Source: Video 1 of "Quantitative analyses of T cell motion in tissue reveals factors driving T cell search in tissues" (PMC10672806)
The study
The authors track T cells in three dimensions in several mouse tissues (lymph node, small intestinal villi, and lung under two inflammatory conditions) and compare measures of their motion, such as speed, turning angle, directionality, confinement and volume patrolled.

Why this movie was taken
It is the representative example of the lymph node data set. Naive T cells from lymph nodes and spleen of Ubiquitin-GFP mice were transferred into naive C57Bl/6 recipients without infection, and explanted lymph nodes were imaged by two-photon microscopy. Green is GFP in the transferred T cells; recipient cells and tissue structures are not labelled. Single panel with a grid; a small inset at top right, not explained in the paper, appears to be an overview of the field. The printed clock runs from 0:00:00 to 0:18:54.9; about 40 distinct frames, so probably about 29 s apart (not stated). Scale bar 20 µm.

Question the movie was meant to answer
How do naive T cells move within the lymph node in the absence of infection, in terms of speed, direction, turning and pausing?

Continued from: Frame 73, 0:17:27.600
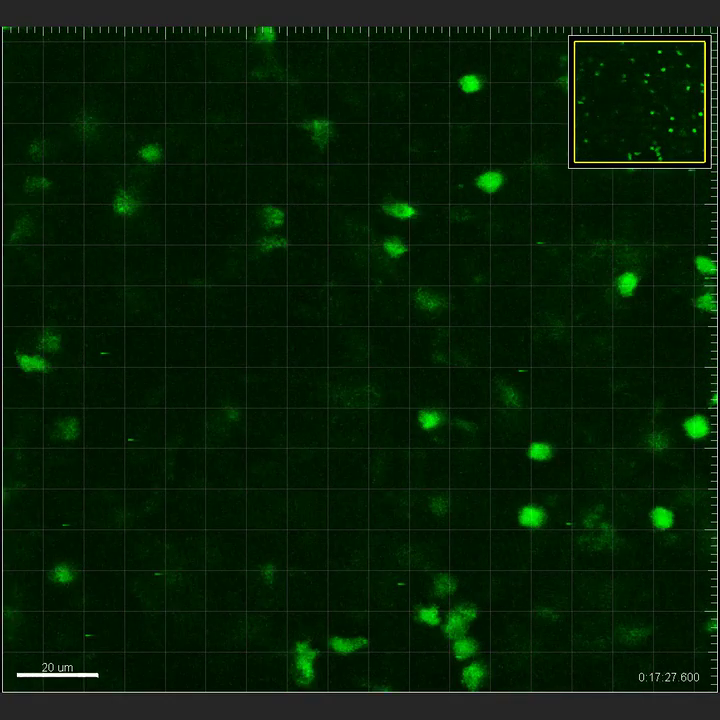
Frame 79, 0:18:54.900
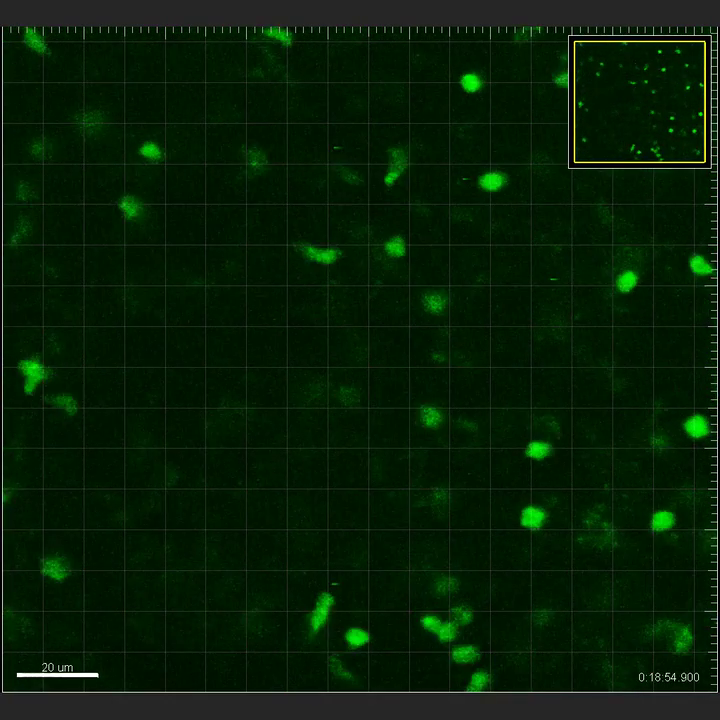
The shared route between two naive T cells ends in a split. The dim pair left of centre now parts, one turning toward the top edge and the other toward the upper-centre pair. Each keeps crawling, covering roughly 14 and 12 µm in 87 s, and they finish nearly 30 µm apart. If they had followed one stromal strand, they probably took different branches, and chance alignment is now harder to dismiss.

The bright upper-centre cell swings from level to steep and advances 4-5 µm in every step, another turn without slowing, while its neighbour stays put. A third cell travels about 13 µm but fades steadily, probably leaving the imaged depth. At the lower edge, one cell crawls about 13 µm as its companion rounds up after 2-3 µm.

The compact pair stays parked to nearly nineteen minutes. Several bright, rounded cells on the right also shift 1 µm or less here, so uninfected tissue holds both persistent crawlers and near-stationary cells, whose arrest remains unexplained.

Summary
Naive T cells search uninfected lymph node by crawling one at a time, pushing out a front, moving the body into it, then drawing in the rear. Known drivers are actin, myosin and CCR7 ligands along stroma, none of them labelled here. Crawling and stalled cells were both evident by 0:00:58. Around 0:01:56 one cell's bulk moved into its leading process and left a thin tail. By 0:08:43 another showed front advance and rear retraction as separate phases. Crawlers covered about 5-11 µm per minute on differing headings, turned repeatedly, and met neighbours briefly: a pair converging by 0:03:52 had separated by 0:07:16. The longest run, at upper left, began from a nearly stationary dim cell after 0:09:42. It slowed in one turn (to 0:12:07), made later large turns without slowing (to 0:13:34 and 0:15:31), then slowed by 0:17:27, about 65 µm from where it stood at 0:08:43. Several bright, rounded cells on the right barely travelled. Of the compact pair, the lower cell shifted about 3 µm net in nineteen minutes and the upper crept about 6 µm, so "parked" means nearly so.

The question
The movie answers partly. Speed varied between and within cells: active cells averaged roughly 5-11 µm/min, with faster single steps. Eleven cells visible from first to last frame typically made net progress below 1.5 µm/min, far under the published average above 10 µm/min [PMC4865483], although staying in view favours slow cells. No common heading appeared, and two cells headed in opposite directions within a few cell lengths (0:04:51). Individual headings persisted for one to several minutes. Turning ranged from gradual curves to swings of nearly 90 degrees, and its cost varied even within one cell, which slowed in one turn (0:12:07) but not in later ones (0:13:34, 0:15:31). Pausing ranged from single steps to near-arrest throughout, clearest by comparing 0:00:00 with 0:18:54. These are rough planar estimates; movement in depth, overlap and few cells prevent reliable distributions or measures of confinement, which need the three-dimensional tracks.

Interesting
1. Near-stationary cells cluster on the right, and the difference grew. In the right third, about 16% of 87 s stretches exceeded 4 µm/min in the first six minutes, but only 2-4% later; in the left third it was 23-33% throughout. The parked cells are also the brightest, so depth may contribute, as may local stroma, a regional boundary or damage in the explant. The pattern is fairly clear, its cause unknown. Label stroma, dendritic cells, B cells and a death marker, and repeat in a live animal.

2. A lower-right cell crawled and turned until about 0:04:22, crept about 1 µm per 29 s to about 0:06:18, then stayed within about 2 µm through 0:18:54 as it rounded. It can be followed in every time step, so crawlers can switch to lasting arrest, perhaps through dendritic cell contact or declining health. The switch is clear, its cause unknown. Combine a calcium reporter with labelled dendritic cells, and compare MHC-deficient hosts.

3. Two dim cells travelled in file about 7-10 µm apart (to 0:17:27), then split by 0:18:54. They may have followed a branching stromal strand, but it is a single example and my confidence is low. Image labelled reticular fibres, and test whether following exceeds chance using time-shifted tracks.

